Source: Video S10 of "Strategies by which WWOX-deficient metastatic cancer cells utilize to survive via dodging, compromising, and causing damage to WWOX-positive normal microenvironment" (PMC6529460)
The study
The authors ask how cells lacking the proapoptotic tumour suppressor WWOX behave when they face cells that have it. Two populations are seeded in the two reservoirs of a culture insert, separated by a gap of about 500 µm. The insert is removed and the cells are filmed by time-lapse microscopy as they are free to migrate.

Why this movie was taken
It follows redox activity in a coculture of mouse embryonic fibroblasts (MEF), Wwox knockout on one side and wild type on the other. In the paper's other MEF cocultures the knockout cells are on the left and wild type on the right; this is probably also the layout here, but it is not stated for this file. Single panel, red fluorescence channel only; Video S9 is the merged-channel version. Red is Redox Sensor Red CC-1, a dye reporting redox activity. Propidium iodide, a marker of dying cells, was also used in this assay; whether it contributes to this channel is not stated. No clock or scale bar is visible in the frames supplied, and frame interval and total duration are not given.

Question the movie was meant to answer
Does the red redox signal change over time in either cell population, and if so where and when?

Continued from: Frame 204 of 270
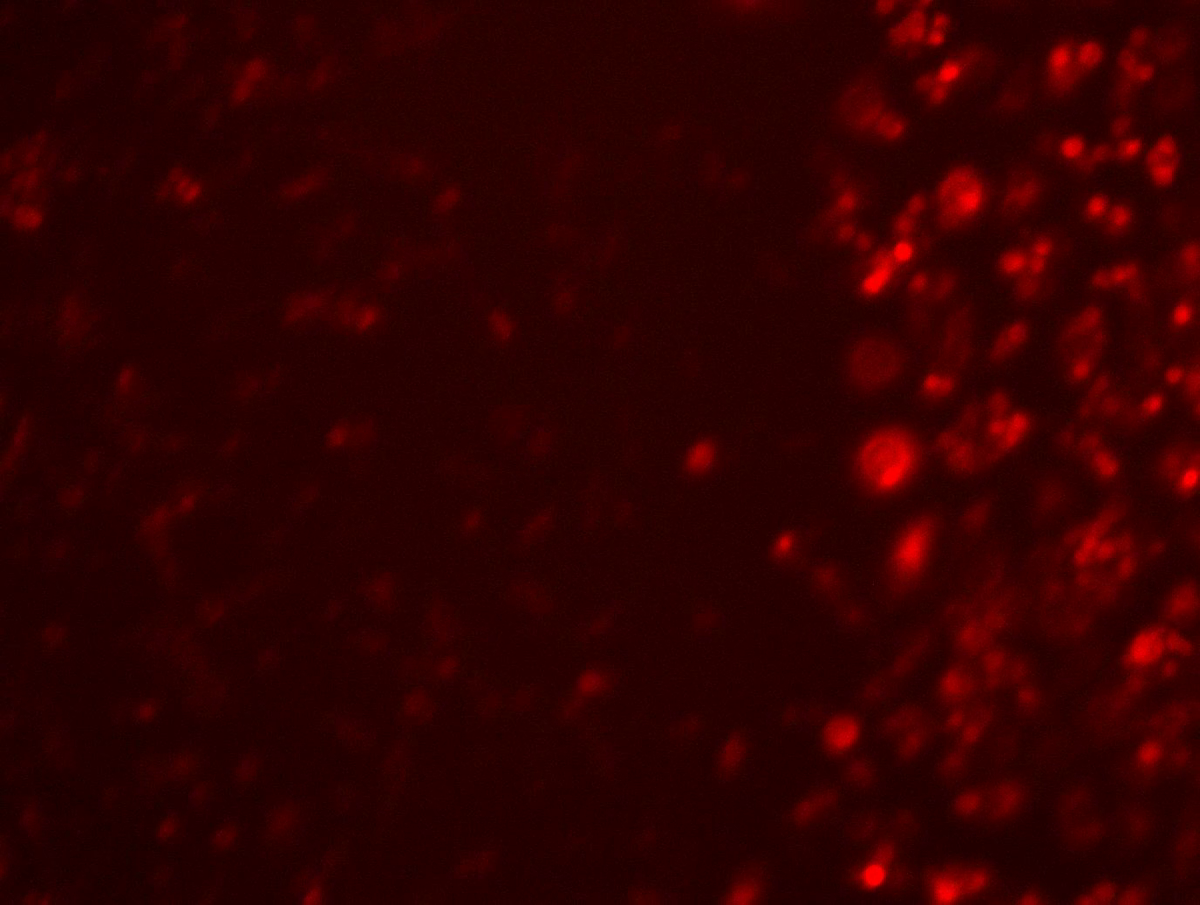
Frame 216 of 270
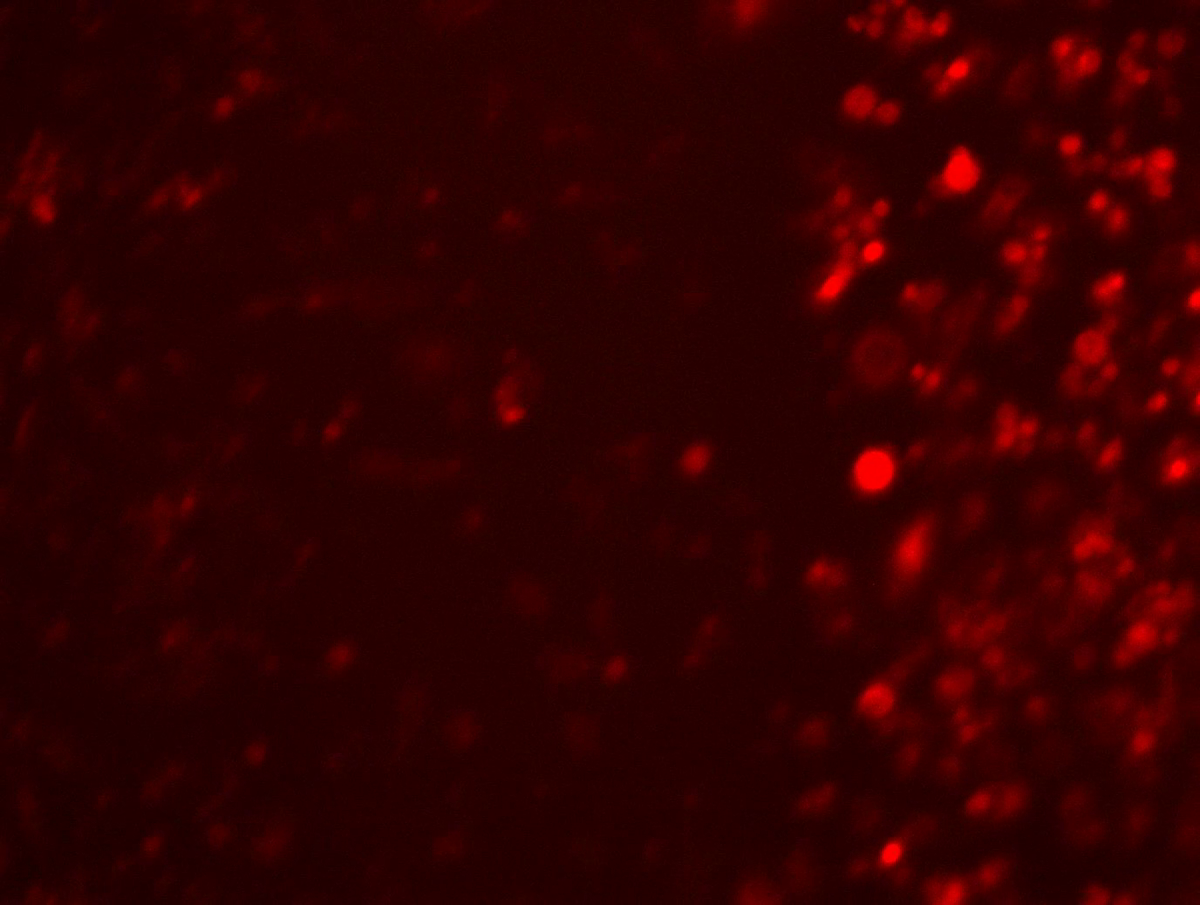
Several probable wild-type cells now round into compact, bright bodies, each at its own time. Above the bright pair, a ringed cell contracts abruptly at the start into a smooth sphere, then becomes pointed where material still clings to it. The upper bright-pair cell keeps its broad outline with a darker centre until mid-interval, then suddenly shrinks to a smaller, evenly bright disc. Only then does it become a smooth, refractile sphere in transmitted light, so this is mitotic rounding; piled-up cytoplasm and loss of the nuclear envelope would brighten its centre without propidium iodide. Two more cells compact nearby, one diffuse at the upper margin and one ringed deeper in the sheet, but their neighbours do not brighten together, which favours individual cell-cycle events over a shared redox stimulus.

Lower down, the shrunken outer daughter shifts back to the margin alongside spindle cells that touch it and probably carry it, and the low-margin sphere moves back, losing some roundness.

The individual knockout-side signals that had cleared fade or move, but the brightest part of that population does not fall back, so its slow gain persists. One probable knockout cell moves along the gap and brightens late, without visible contact.

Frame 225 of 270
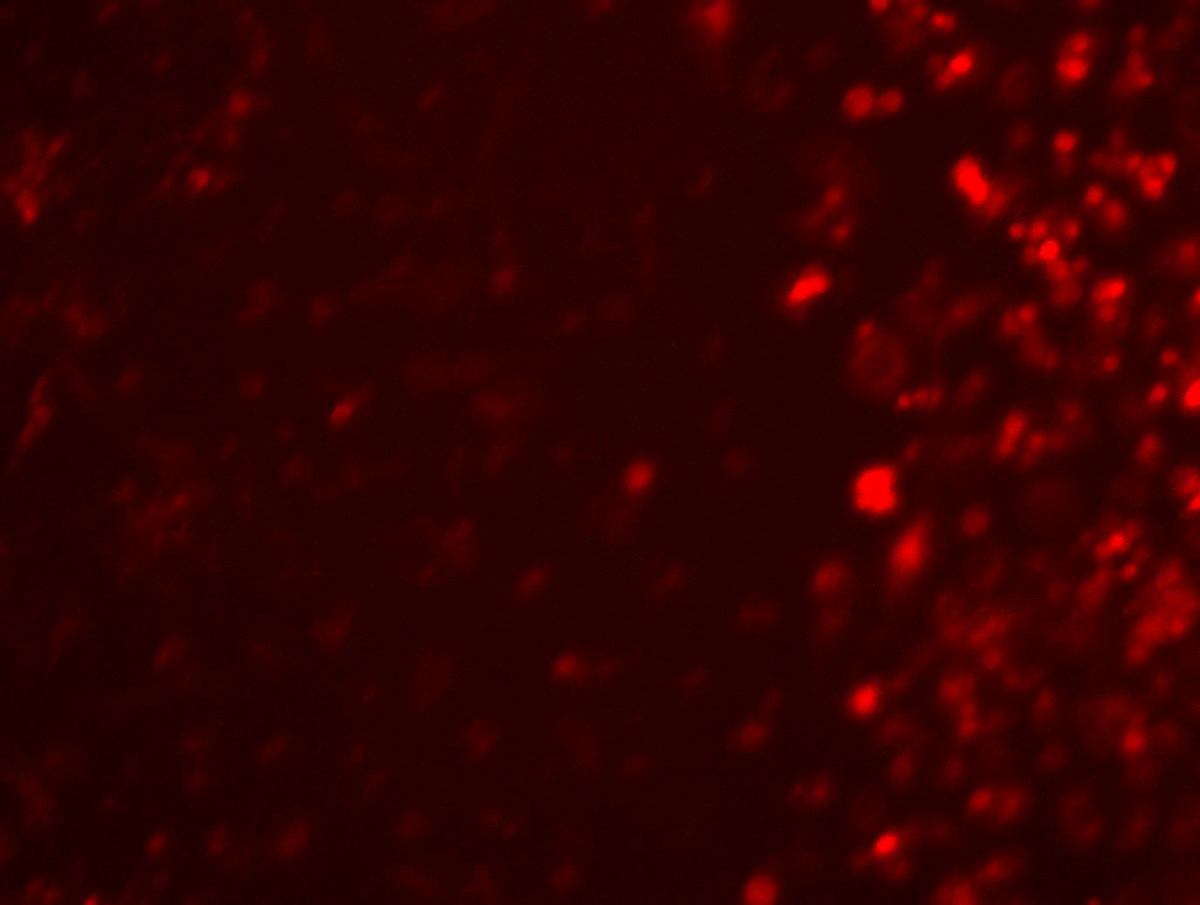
Two neighbouring wild-type cells (probable genotype) are now at the end of mitosis. The upper cell of the bright pair stays a smooth sphere at first, then pushes out a bulge that changes direction within a frame or so, ending lobed but still intensely labelled. Such cortical blebbing is common as a cell enters cytokinesis and here precedes any loss of signal. Its neighbour deeper in the sheet goes from pointed to elongated and double-lobed; transmitted light shows two rounded daughters by the end, so it divides. The deep ringed cell loses its round outline quickly.

Above the pair, a compact bright body and its companions travel rapidly into the sheet while an elongated body beside them shifts toward the gap. They are shrunken, dark bodies, and a thin spindle cell is threaded through them as they part, so they are probably being pulled along or carried.

In the gap, two labelled objects move farther toward the knockout side without brightening; the clearer one is the rough, shrunken body, travelling with small cells attached. The probable knockout cell that brightened last time stretches and fades almost immediately, so that change was transient. The brightest knockout-side signals nevertheless keep edging up as a group.

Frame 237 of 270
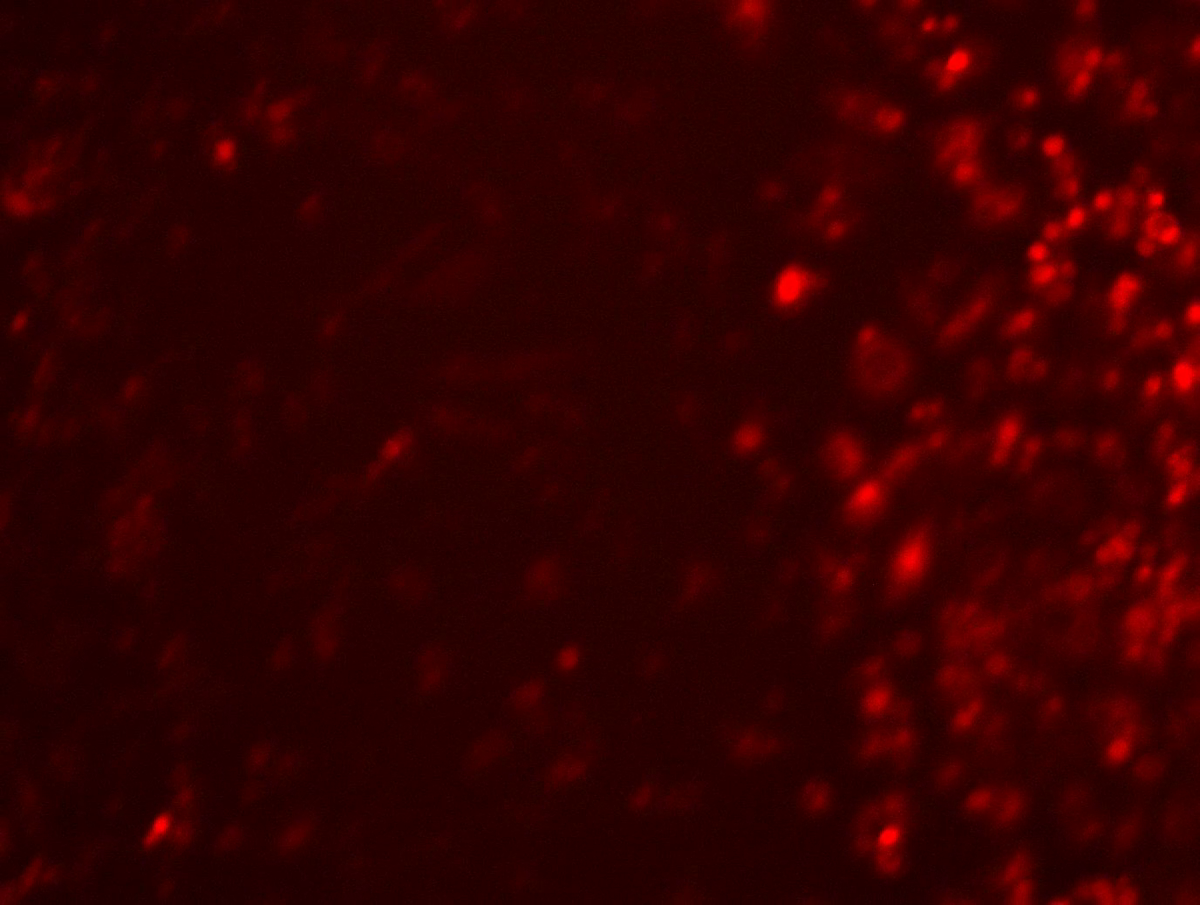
The upper cell of the bright pair divides. Its lobed body clefts at once, separates into rounded daughters within a few frames, and these dim as they respread. Transmitted light shows three rounded bodies rather than two; the third, less bright, flattens into the sheet as the long process that seems to leave the lower daughter. A three-way division is therefore probable, though overlap of a neighbour is possible. Loss of signal fits dye being shared and thinned, not reduced.

The daughters of the neighbouring division give way more gradually to dim, diffuse patches with dark debris on them, also respreading. Rounding in these wild-type cells (probable genotype) is thus partly proliferative.

In the gap, the shrunken labelled body returns steadily toward the wild-type margin. It stays rough and compact and moves with pale cells attached, so it is probably carried rather than migrating. Two probable knockout-side signals far from that front look brighter late, one after moving in from the field's edge; both sit in groups of compact, dark bodies. Others stay dim, so that side's gain is carried by few objects. The wild-type sheet also edges up slightly, by about five percent.

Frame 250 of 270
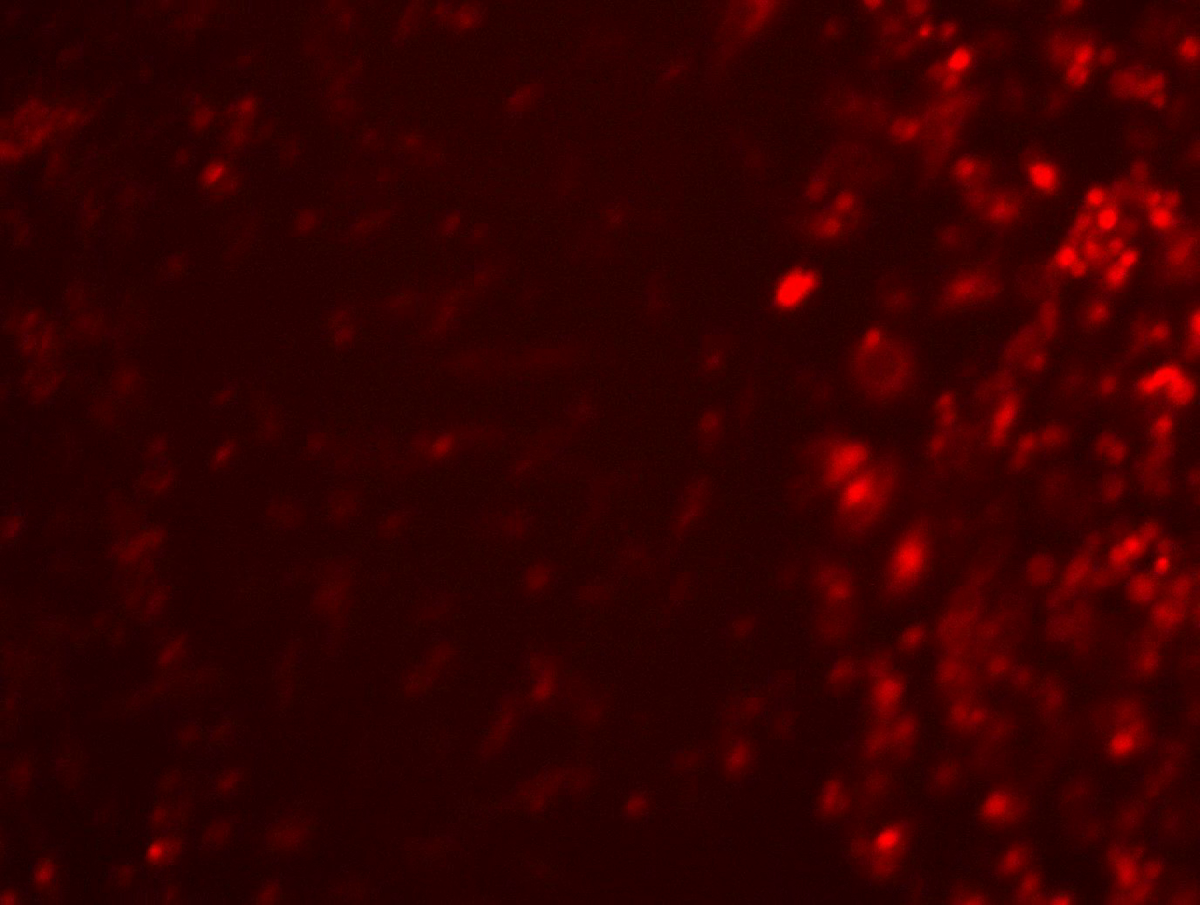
Deep in the probable wild-type sheet, a chain of small, bright bodies is being drawn together. They lie along two diverging arms at first, rearrange by mid-interval, then gather into a rounded cluster late, leaving one compact body behind. In transmitted light each is a compact, dark, refractile body, so they are probably dead cells and apoptotic fragments. Motile neighbours could be pulling or engulfing them; fibroblasts can clear apoptotic cells in other systems (PMC5712531). The brightening is probably mostly crowding.

At the margin, the shrunken labelled body finishes its return from the gap and by mid-interval abuts the upper of the daughter cells. The long process on the lower one fades over the same period. Two brighter bodies then lie side by side across a dark cleft: in transmitted light each is a spread, labelled cell with a dark compact body resting on it, so the bright centres mix the two signals. The ringed cell above hardly changes.

The two brighter knockout-side signals do not sustain their gain individually: the upper dims, while the lower fades, partly recovers and ends dimmer. Even so, the brightest signals across both populations continue a slight upward drift.

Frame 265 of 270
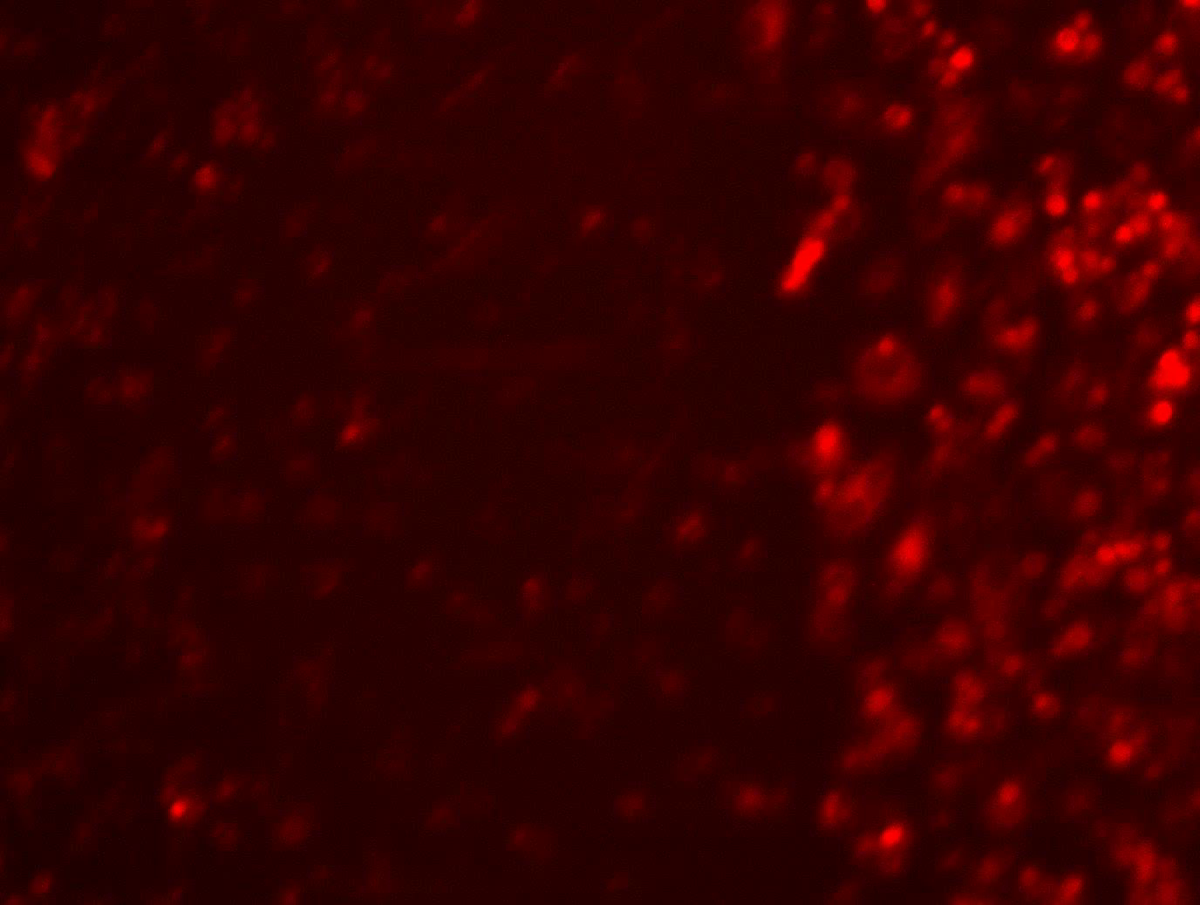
Dying cells, not only living migrants, now shape the brightest signals at the probable wild-type front. The bright compact body at the upper margin holds its form at first, then steadily elongates: its gap-facing end hardly moves while label extends back toward fainter bodies that line up behind it. In transmitted light its surface breaks into blebs and it lengthens as a row of rounded, dark fragments, so this is probably late cell death and fragmentation rather than repolarising. The faint bodies behind are separate compact bodies on a spread cell.

Of the two signals across the cleft, the upper, with the compact body on it, tightens and shifts outward, while the lower cell spreads and dims, its label again surrounding a darker nucleus. That fits respreading and dye thinning. Deep in the sheet, the gathered cluster of compact bodies tightens briefly, then loosens, so its crowding was reversible.

One probable knockout cell moves back toward its own population without a clear gain. Another labelled object, far from contact, ends more compact and brighter beside a heap of dark bodies. Both sides drift up a little, but the difference between them persists, without an evident response to proximity.

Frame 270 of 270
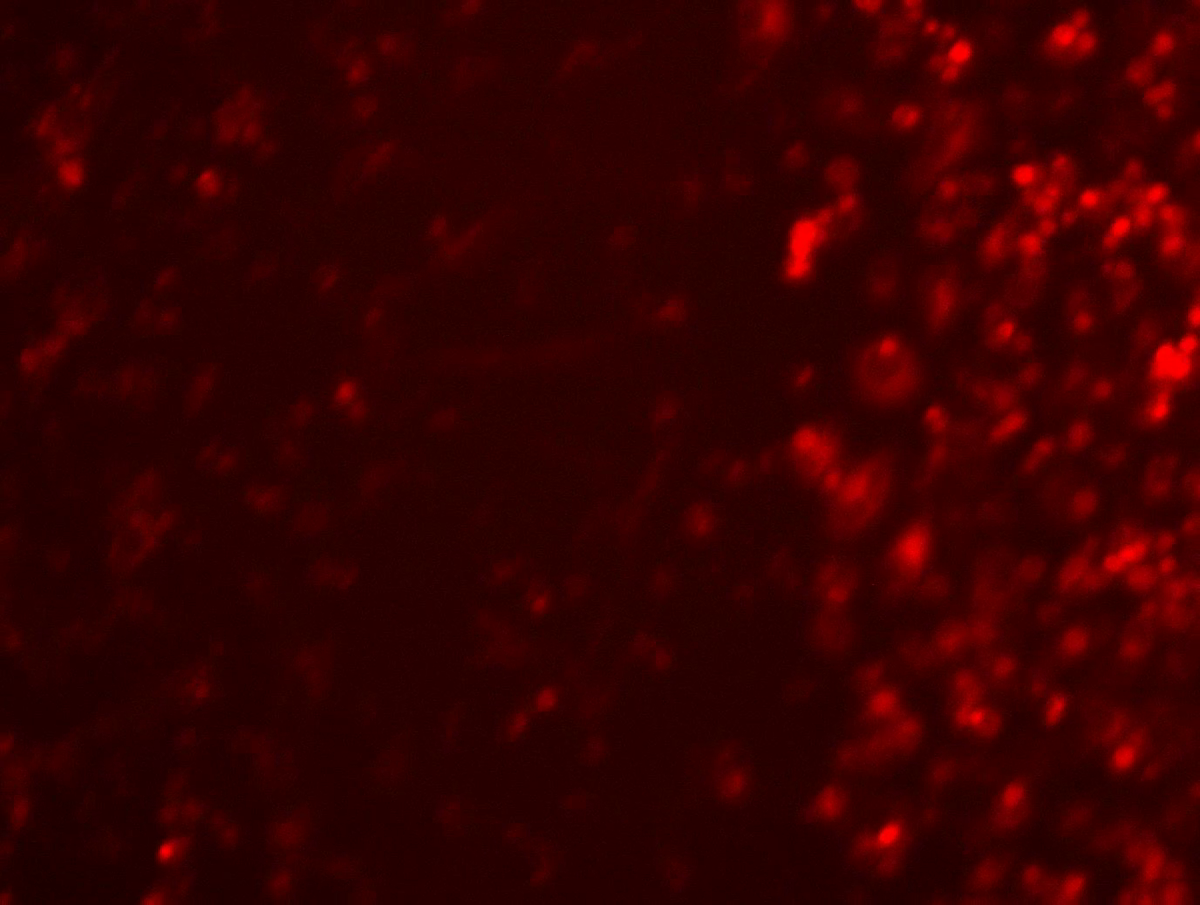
The probable wild-type sheet ends the movie with living cells reshaping among condensed remains. The elongated upper-margin body keeps its form at first, then shortens and thickens while staying next to the fainter bodies behind it; it is a string of blebbed, dark fragments in transmitted light, so this probably repacks existing dye. The upper of the two signals across the cleft stays compact for about half the interval, then broadens and dims. Deep in the sheet, the loosened cluster of compact bodies extends toward the front, led by a bright one, probably pulled or carried by moving neighbours.

Probable knockout cells keep crawling, one bright signal moving along the sheet and another toward the gap, without general brightening over these few frames. Across the movie, the clearest gain was early, on the probable wild-type side and before visible contact, then came a long plateau and a small late rise of about a fifth. On the knockout side a few compact signals brightened slowly while most cells stayed dim. Genotype, dye loading and cell death remain unseparated as causes.

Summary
Two fibroblast populations, Wwox-knockout (probably left) and wild-type (probably right), meet across a gap while accumulating fluorescent RedoxSensor CC-1. The right-hand cells' polygonal shape matches the paper's wild-type-only coculture (Video S11), supporting that layout. The wild-type sheet starts with more signal, rises about fourfold above the empty gap from frame 3 to 22 and about fivefold to sixfold by frame 65, stays within roughly 15% of that to about frame 216, then gains about a fifth by the end. A bright margin cell that never rounds (the lower of the pair) gains until about frame 36 and then holds, so the early rise is not only a shape effect. Label encircling dark nuclei points to cytoplasmic organelles, probably mitochondria or lysosomes.

Knockout cells cross the gap singly and almost unlabelled. In the transmitted-light view of this field (Video S9) one touches the wild-type margin by about frame 62, and others by 96–110, without an evident response. The rapid travellers past mid-gap at 156–167 are probably knockout cells returning, not wild-type cells; the outer daughter of an early wild-type division stays near its front. Wild-type cells divide at about frames 94, 183 and 225–226, the last probably three ways, rounding and brightening before each division. Others bleb and shrink, at the margin (about frames 121–138 and 179) and in the gap (191–197), leaving compact bright bodies.

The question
Yes, in both populations, but unequally. The wild-type rise is early, spans the sheet and begins while the fronts are well apart. The knockout side's typical signal barely changes, but its brightest one percent rises about two and a half times over background from frame 96 to 265. Most of those late bright objects are compact, dark bodies, so condensation or death could explain much of it. The same group reported a more than fivefold CC-1 rise and apoptosis in wild-type cells facing knockout cells (PMC8211909); the size of the rise here agrees. This movie alone cannot show that knockout cells cause it. In the wild-type-only coculture (Video S12) one sheet also gains label over about 20 frames as the other, already loaded, loses it, then changes slowly, ending about half as bright as the sheet here, if display scaling is equal. Dye redistribution, cell density and propidium iodide in dying cells remain alternatives to oxidation.

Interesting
1. The control suggests dye moves between sheets through the medium. If so, the earliest rise partly measures loading, and the excess over the control after about frame 25 is the better redox evidence. Confidence is high that the control's two sheets change in opposite directions, moderate for the mechanism. Loading both sides equally, a medium-only control and a ratiometric redox sensor would test it.

2. Many of the brightest late objects are shrunken, blebbed bodies, often moving with neighbours that may carry or engulf them. Brightness may therefore track death and crowding as much as redox state. Confidence is high for their shape, moderate for death. A caspase reporter and a death dye in a separate channel would help.

3. Gap entry is asymmetric: knockout cells fill the gap as individuals while the wild-type front stays near its margin, whereas both wild-type sheets advance together in the control. Repulsion, death at this front or a difference in motility could explain it. Genotype-specific nuclear labels and swapped sides would separate these.

